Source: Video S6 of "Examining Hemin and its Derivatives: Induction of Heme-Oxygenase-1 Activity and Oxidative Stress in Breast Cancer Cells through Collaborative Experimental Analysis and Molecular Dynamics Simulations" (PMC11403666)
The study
The authors treat MDA-MB-231 triple-negative human breast cancer cells with hemin (an iron porphyrin) or with hemin joined to tyrosine (H-Tyros) or styrene (H-Styr), and test effects on migration, heme oxygenase-1, apoptosis markers, mitochondria and reactive oxygen species.

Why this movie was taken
It is one of a set of scratch (wound healing) assays comparing untreated cells with each compound at 4 or 8 μM. Cells were grown around a silicone insert, which was removed after 24 h to leave a cell-free gap. Here they are in serum-free RPMI with 4 μM H-Tyros. The grey images come from an IncuCyte live-cell system; no fluorescent marker is described for this assay. Single panel, one image per hour, printed clock 0 h to 23 h. Scale bar 800 μm; field 2.75 x 2.44 mm.

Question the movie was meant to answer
How do the cells and the gap area behave over about a day with this compound?

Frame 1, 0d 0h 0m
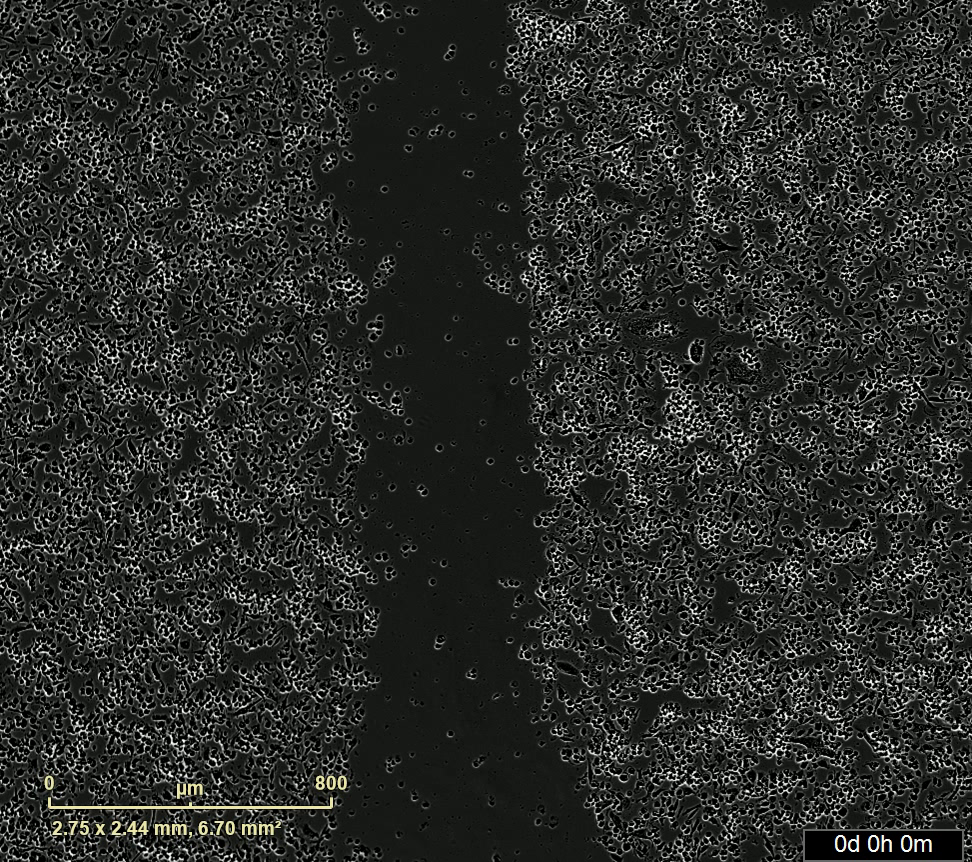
MDA-MB-231 cells are mesenchymal-like breast cancer cells reported to lack E-cadherin (PMC10580390). In other work they migrate mostly as individuals: Rac- and Arp2/3-driven actin pushes out a front, integrins grip the substrate and myosin II pulls up the rear. Opening free space beside a dense population normally lets edge cells spread, polarise and crawl in. Serum-free medium removes much of the growth stimulus, so gap filling should depend more on motility than on division. The test is whether 4 μM H-Tyros changes this. Hemin can induce heme oxygenase-1 and, through its iron, promote oxidative stress, so the compound could slow crawling, weaken adhesion or kill cells. This movie alone cannot separate those causes.

At 0 h, two crowded populations flank a gap about 400–500 μm wide over most of its length, because loose cells make both margins ragged; it widens to about 650 μm at one end. Its floor holds only scattered round cells and small particles, probably cells dislodged when the insert came out. Edge cells have not yet extended obvious fronts into it. Within the sheets, many cells are compact, rounded and clustered, with flatter spindle-shaped cells and bare patches between them. Many are therefore weakly spread already, perhaps from crowding, recent handling or serum withdrawal; a drug effect this early cannot be assumed. In one sheet, two broad granular bodies carry round cells beside a sparse patch; each may be a very large cell or a flattened group.

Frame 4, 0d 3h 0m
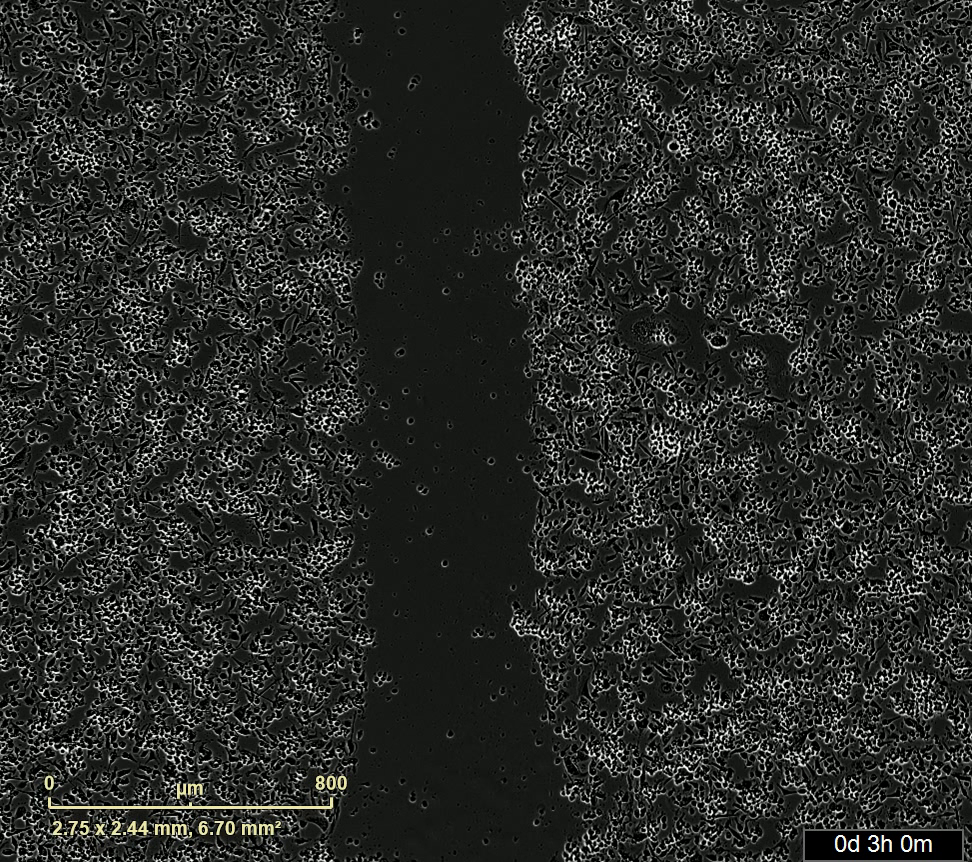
The edge cells have barely begun to colonise the gap. After three hours both margins lie close to where they started, with no row of polarised leading cells. The widest end has narrowed by several tens of micrometres on one side, while stretches of the opposite margin retreat by about 40 μm as loosely held round cells come away. A compact clump of round cells juts from the first margin within the first hour, sits about 90 μm farther along it and reshaped by 2 h, then holds to 3 h. That fits resettling of loose cells better than crawling.

Inside the sheets, the round cells rearrange from hour to hour into tighter clumps, exposing more spindle-shaped cells and bare floor between them. Many are therefore probably loosely attached, lying on or among a better-spread adherent layer, rather than simply weakly spread as I first suggested. Fewer round cells remain in the gap. Most have left or shifted, but roughly a fifth still sit where they were at 0 h, so a minority have at least weak anchorage. The spindle cells suggest that some cells still hold adhesions and tension. Slow polarisation, serum lack or H-Tyros could each explain the delay.

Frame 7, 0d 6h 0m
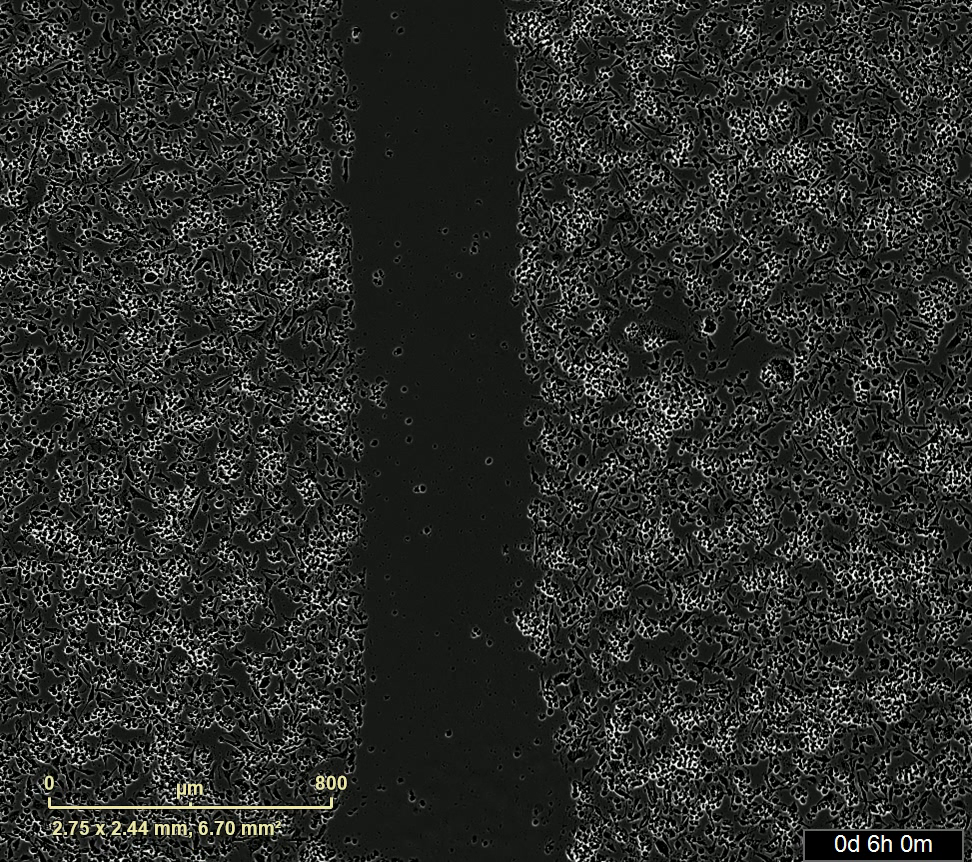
The edge cells still fail to convert free space into directed crawling, but they tidy the border. Over these three hours both margins stay put to within roughly a cell or two, and the gap remains about 430–480 μm wide along most of its length. Their raggedness falls by about a third or more as protruding round cells leave, and some flattened edge cells now lie lengthwise along the border. They have elongated, but along the edge rather than into the gap.

Motility is not abolished. Inside the sheets, clumps regroup every hour and spindle cells appear in new places. At the sparse patch in one sheet, a granular body with round cells on it moves about 90 μm while a thin crescent-shaped skirt on one side draws in. That looks like a very large flat cell, or a fused group, retracting and crawling, although round cells could also be carried passively. The movement has no net direction into the gap.

About half of the cells and larger particles in the gap hold position from 3 to 6 h, so some cells probably adhere weakly without spreading, while others have gone. Widespread detachment is not evident. Impaired spreading or polarisation fits, but serum lack alone could cause it.

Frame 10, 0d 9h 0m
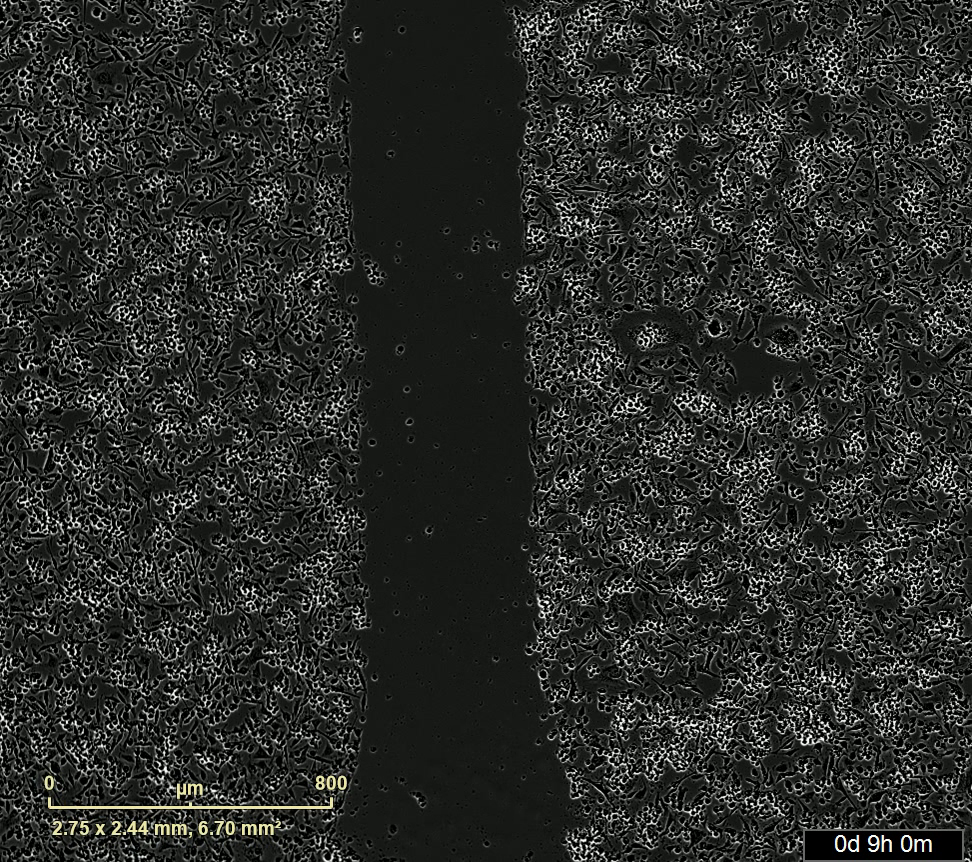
The edge cells are still not migrating into the gap: from 6 to 9 h both margins stay in place to within about a cell, the gap remains roughly 440–480 μm wide along most of its length, and no leading cells extend into it. Losing contact on one side does not leave them shapeless, though. Thin spindle cells lie lengthwise along stretches of both borders, which are now nearly straight. The cells probably pull on the floor and on neighbours inside the line but find little to hold, or little to steer them, beyond it.

Round cells at the margins also change attachment. Two clumps that projected from opposite edges are gone by 8 h, while a new clump forms beside the other cells of one edge around a few cells already sitting there, and persists to 9 h. Such quick exchange without spreading fits loosely held cells coming off and resettling, probably through weak integrin anchorage. It supports the earlier view that these bulges were not crawling fronts.

Several single round cells in the gap keep their positions but do not flatten. Inside the sheets, clumps still regroup hourly among spindle cells, so shape change and traction probably persist. Viability, serum lack and a drug effect remain unresolved.

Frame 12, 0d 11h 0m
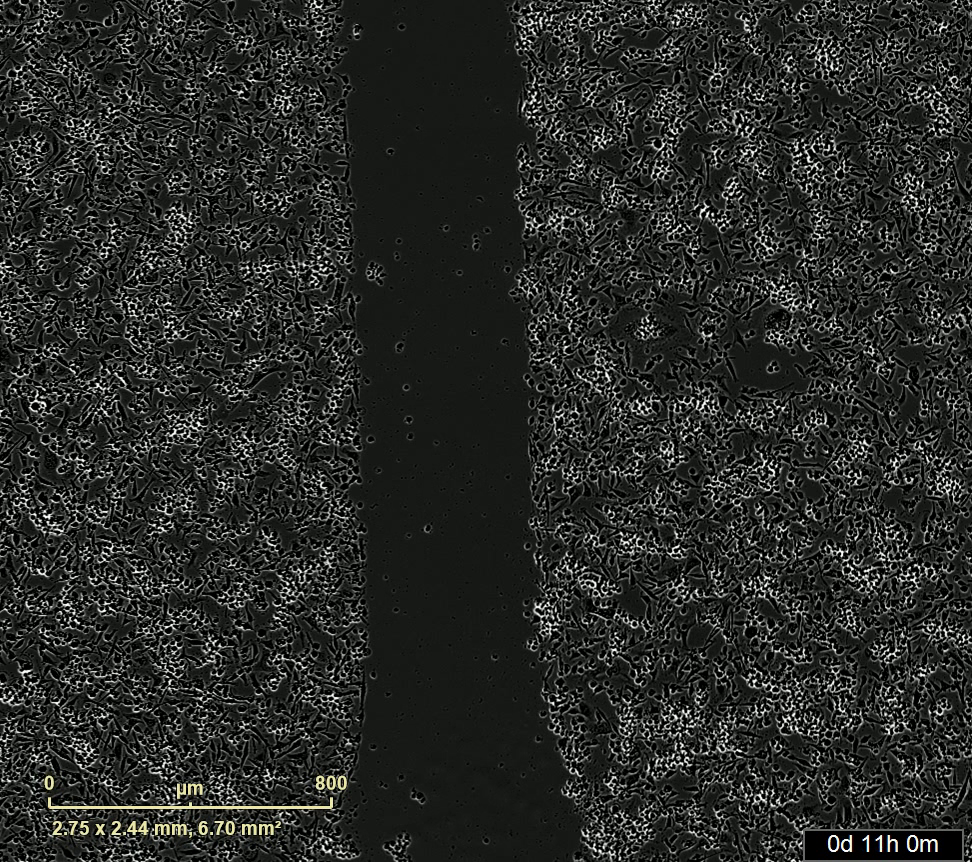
The edge cells remain unable, or unprompted, to invade. From 9 to 11 h both margins hold to within about a cell over most of their length, the gap stays roughly 440–480 μm wide, and no leading cells extend into it. At the widest end one margin even recedes by a few tens of micrometres, probably as loosely held cells leave.

Weak attachment still explains the local changes. At the widest end a cluster of round cells appears in the gap near the opposite margin by 10 h and persists, too suddenly for crawling. The older clump farther along that margin, which formed by 8 h, pulls into a more compact group, suggesting cell–cell contact outweighs spreading on the floor. Most single cells in the gap stay put and round.

Inside one sheet, a few round cells enter the long-bare patch by 10 h and remain, while spindle cells encroach on its rim. Some cells therefore probably retain motility, so the stalled margins need not mean death. In the paper's untreated movie the gap has narrowed by about a fifth by this time, almost all through one margin, while the other holds still much as here. A stalled border can therefore occur without H-Tyros, and one well cannot settle the compound's part.

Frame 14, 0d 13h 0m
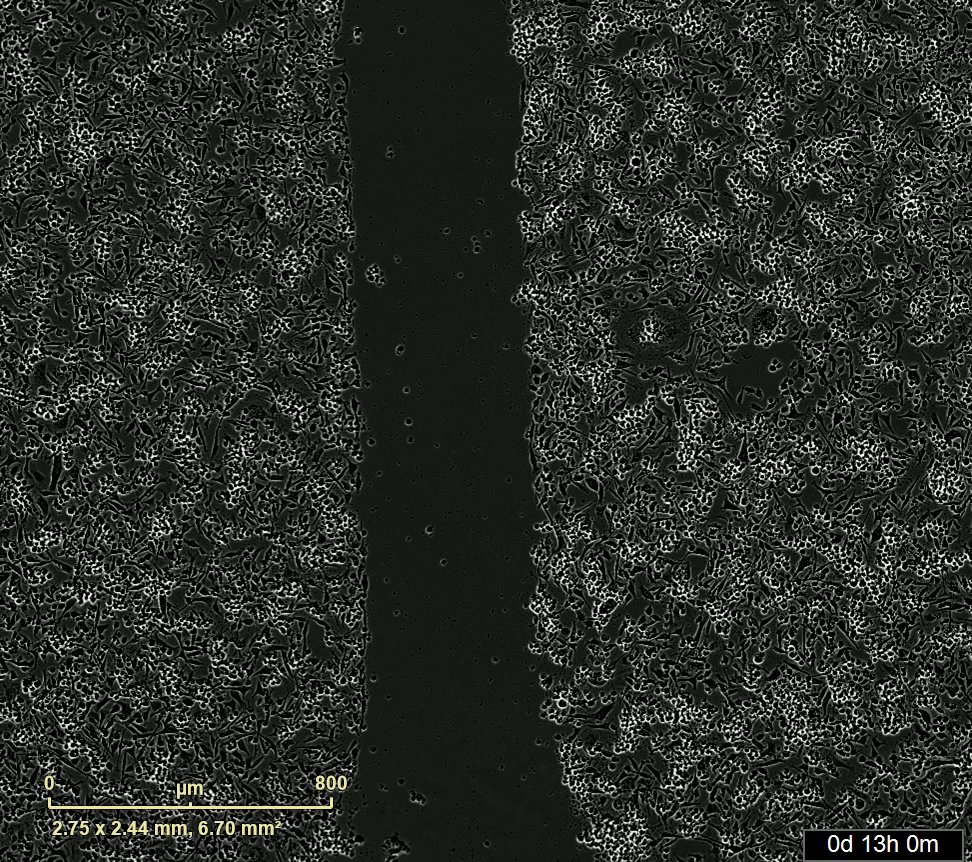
The edge cells still do not invade. From 11 to 13 h both margins stay within about a cell or two of where they were, and the gap remains about 440–480 μm wide over most of its length. The cluster of round cells that arrived at the widest end by 10 h persists, the older one near the same margin stays compact, and most single cells in the gap neither flatten nor travel.

Inside the sheets, round cells keep regrouping, most visibly in the sheet facing those clusters. Each hour their clumps redraw between spindle cells and irregular bare patches, and several now sit right at the margin without sending cells forward. Cell–cell cohesion may be outcompeting substrate spreading, though drift of loose cells could contribute. Clumping alone need not stop invasion: the untreated sheets clump even more strongly while one of their margins advances.

The long-bare patch persists with its few round occupants, while elongated cells at its rim change position. Those cells probably still generate traction, so free space alone is evidently not setting a direction. Neither widespread detachment nor obvious fragmentation appears, but viability remains untested.

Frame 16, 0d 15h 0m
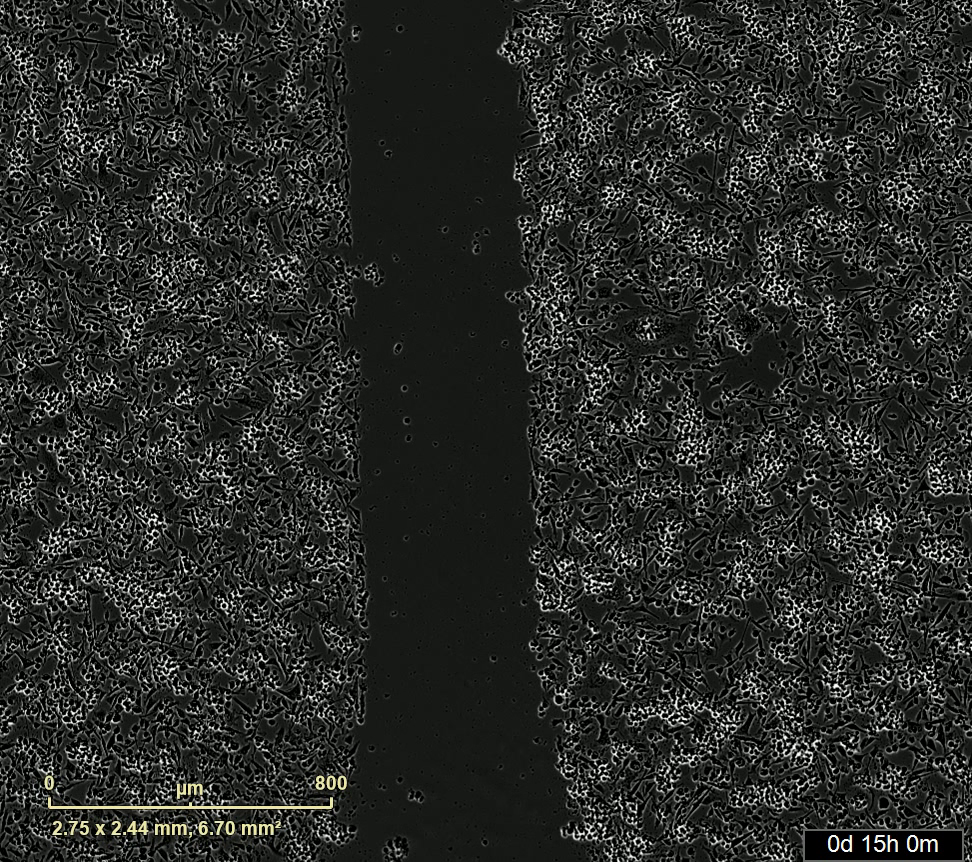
The edge cells still fail to migrate into the gap at 15 h: both margins hold to within a cell or two and most of the gap remains about 440–480 μm wide. Long spindle cells lie along stretches of both borders, parallel to the free space, so edge cells can stretch and pull without turning into the gap. A clump at the narrower end pushes out by a few tens of micrometres, but its cells stay round, so this looks more like local regrouping than a crawling front.

Weak anchorage persists at the margin. The older stranded cluster, which formed by 8 h, becomes linked to its neighbouring margin by a few round cells by 14 h, and the link persists. Two single round cells farther along the gap are gone by then.

Inside the sheets, long, thin spindle cells stretch between the shifting clumps, and elongated cells encroach on the long-bare patch. Some cells therefore probably retain actin-driven protrusion and traction, so the stall looks more like failure to direct protrusion across the border than complete immobility. H-Tyros and serum lack remain inseparable here.

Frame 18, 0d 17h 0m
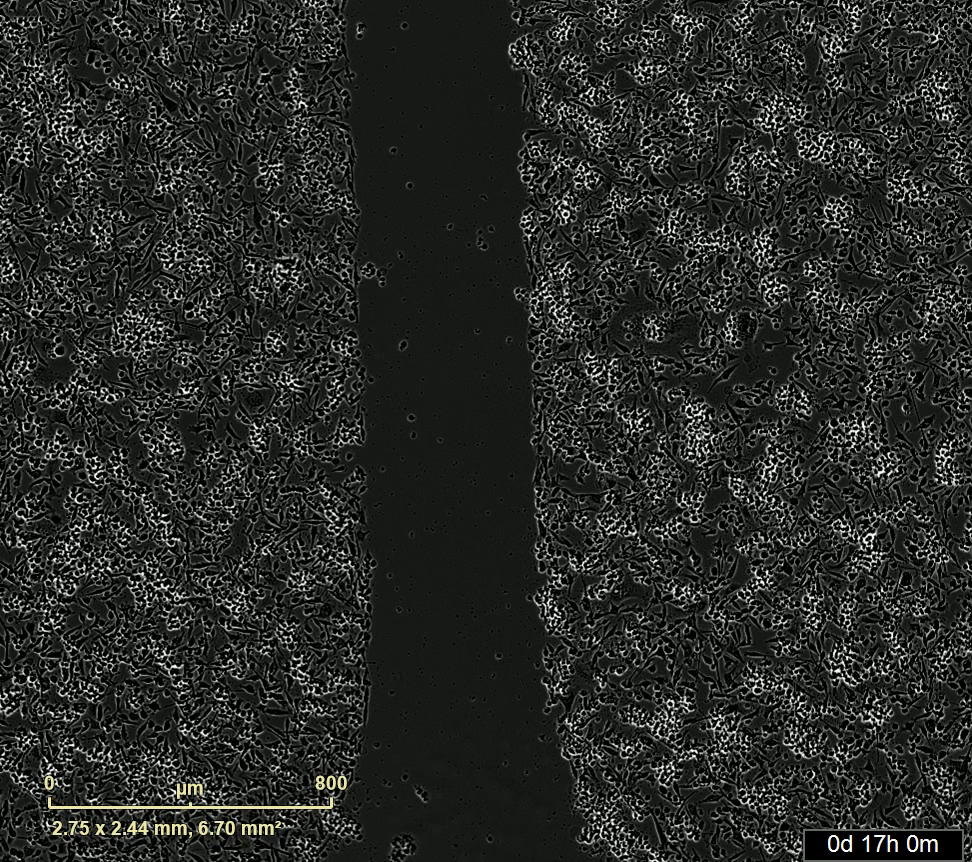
The edge cells still do not invade at 17 h. Measured against stationary cells, since the whole field shifts slightly, both margins hold to within about a cell over most of their length and the gap stays about 450–490 μm wide.

The outgrowth of round cells at the narrower end has not advanced. It has drawn into a smaller, rounder bulge, supporting the view that it was regrouping rather than a crawling front. The stranded cluster likewise sits closer to its margin, and at the widest end one edge recedes by a few tens of micrometres. Between 16 and 17 h one long-resident round cell leaves the gap and another appears elsewhere, so some anchorage remains weak.

Inside the sheets, many clumps look more discrete, with spindle cells between them. Beside the long-bare patch, round cells tighten into a compact island while elongated cells reach across its rim. Contractile cohesion probably gathers the clumps, though passive drift of loose cells could contribute. Local motility persists without outward bias; its cause remains unresolved.

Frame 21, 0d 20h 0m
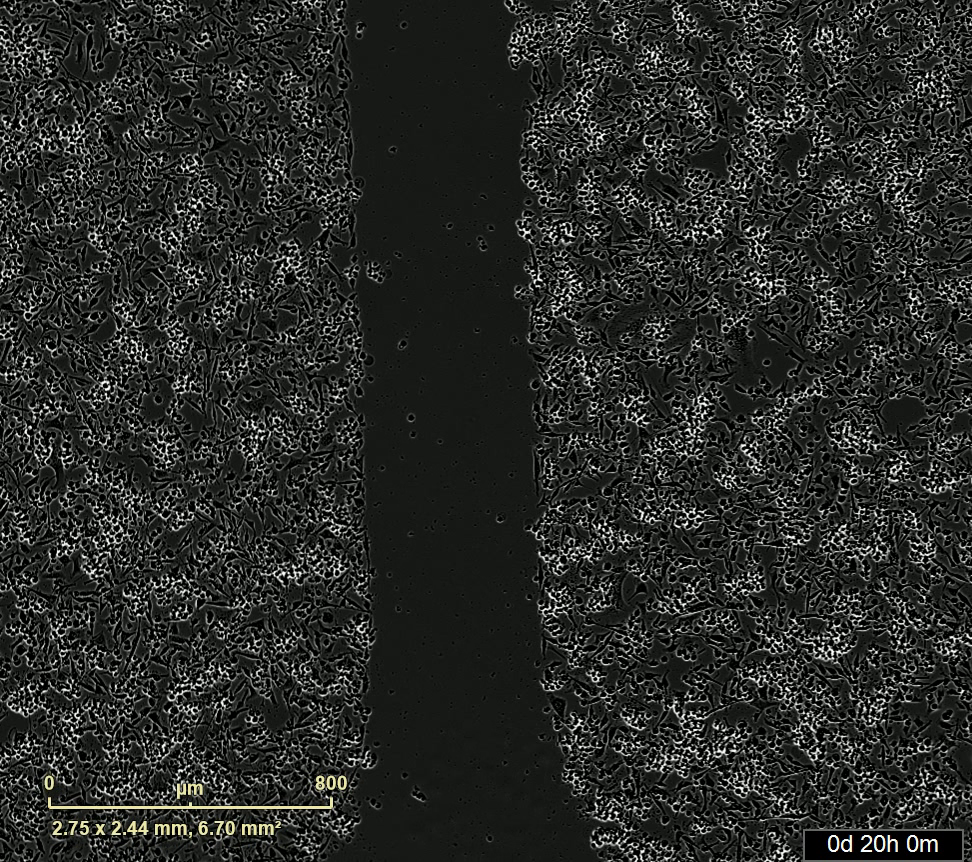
The edge cells still do not invade at 20 h: both margins stay within about a cell or two over most of their length, and the gap remains about 440–490 μm wide. At the narrower end, the bulge of round cells gathers more members by 19 h without sending out leaders. At the widest end, the cluster that had settled in the gap by 10 h leaves by 18 h, while a similar clump appears against the nearby margin. By 19 h a clump sits farther along that margin, and by 20 h only a smaller one remains. This may be one clump coming loose and resettling, again too abruptly for crawling. Eight hours on the floor had not made its cells spread.

Inside the sheets, attachment and cohesion keep being remade. The compact island beside the long-bare patch loosens by 20 h, so its tightening was reversible, and elongated cells now reach across that patch. Nearby, spindle cells vacate another opening, which rounds into a smooth-rimmed hole about 100 μm wide. Cortical tension and contractility in the bordering cells probably shape it, though loss of loose cells could help. Ongoing remodelling argues against wholesale death, but H-Tyros and serum lack remain inseparable.

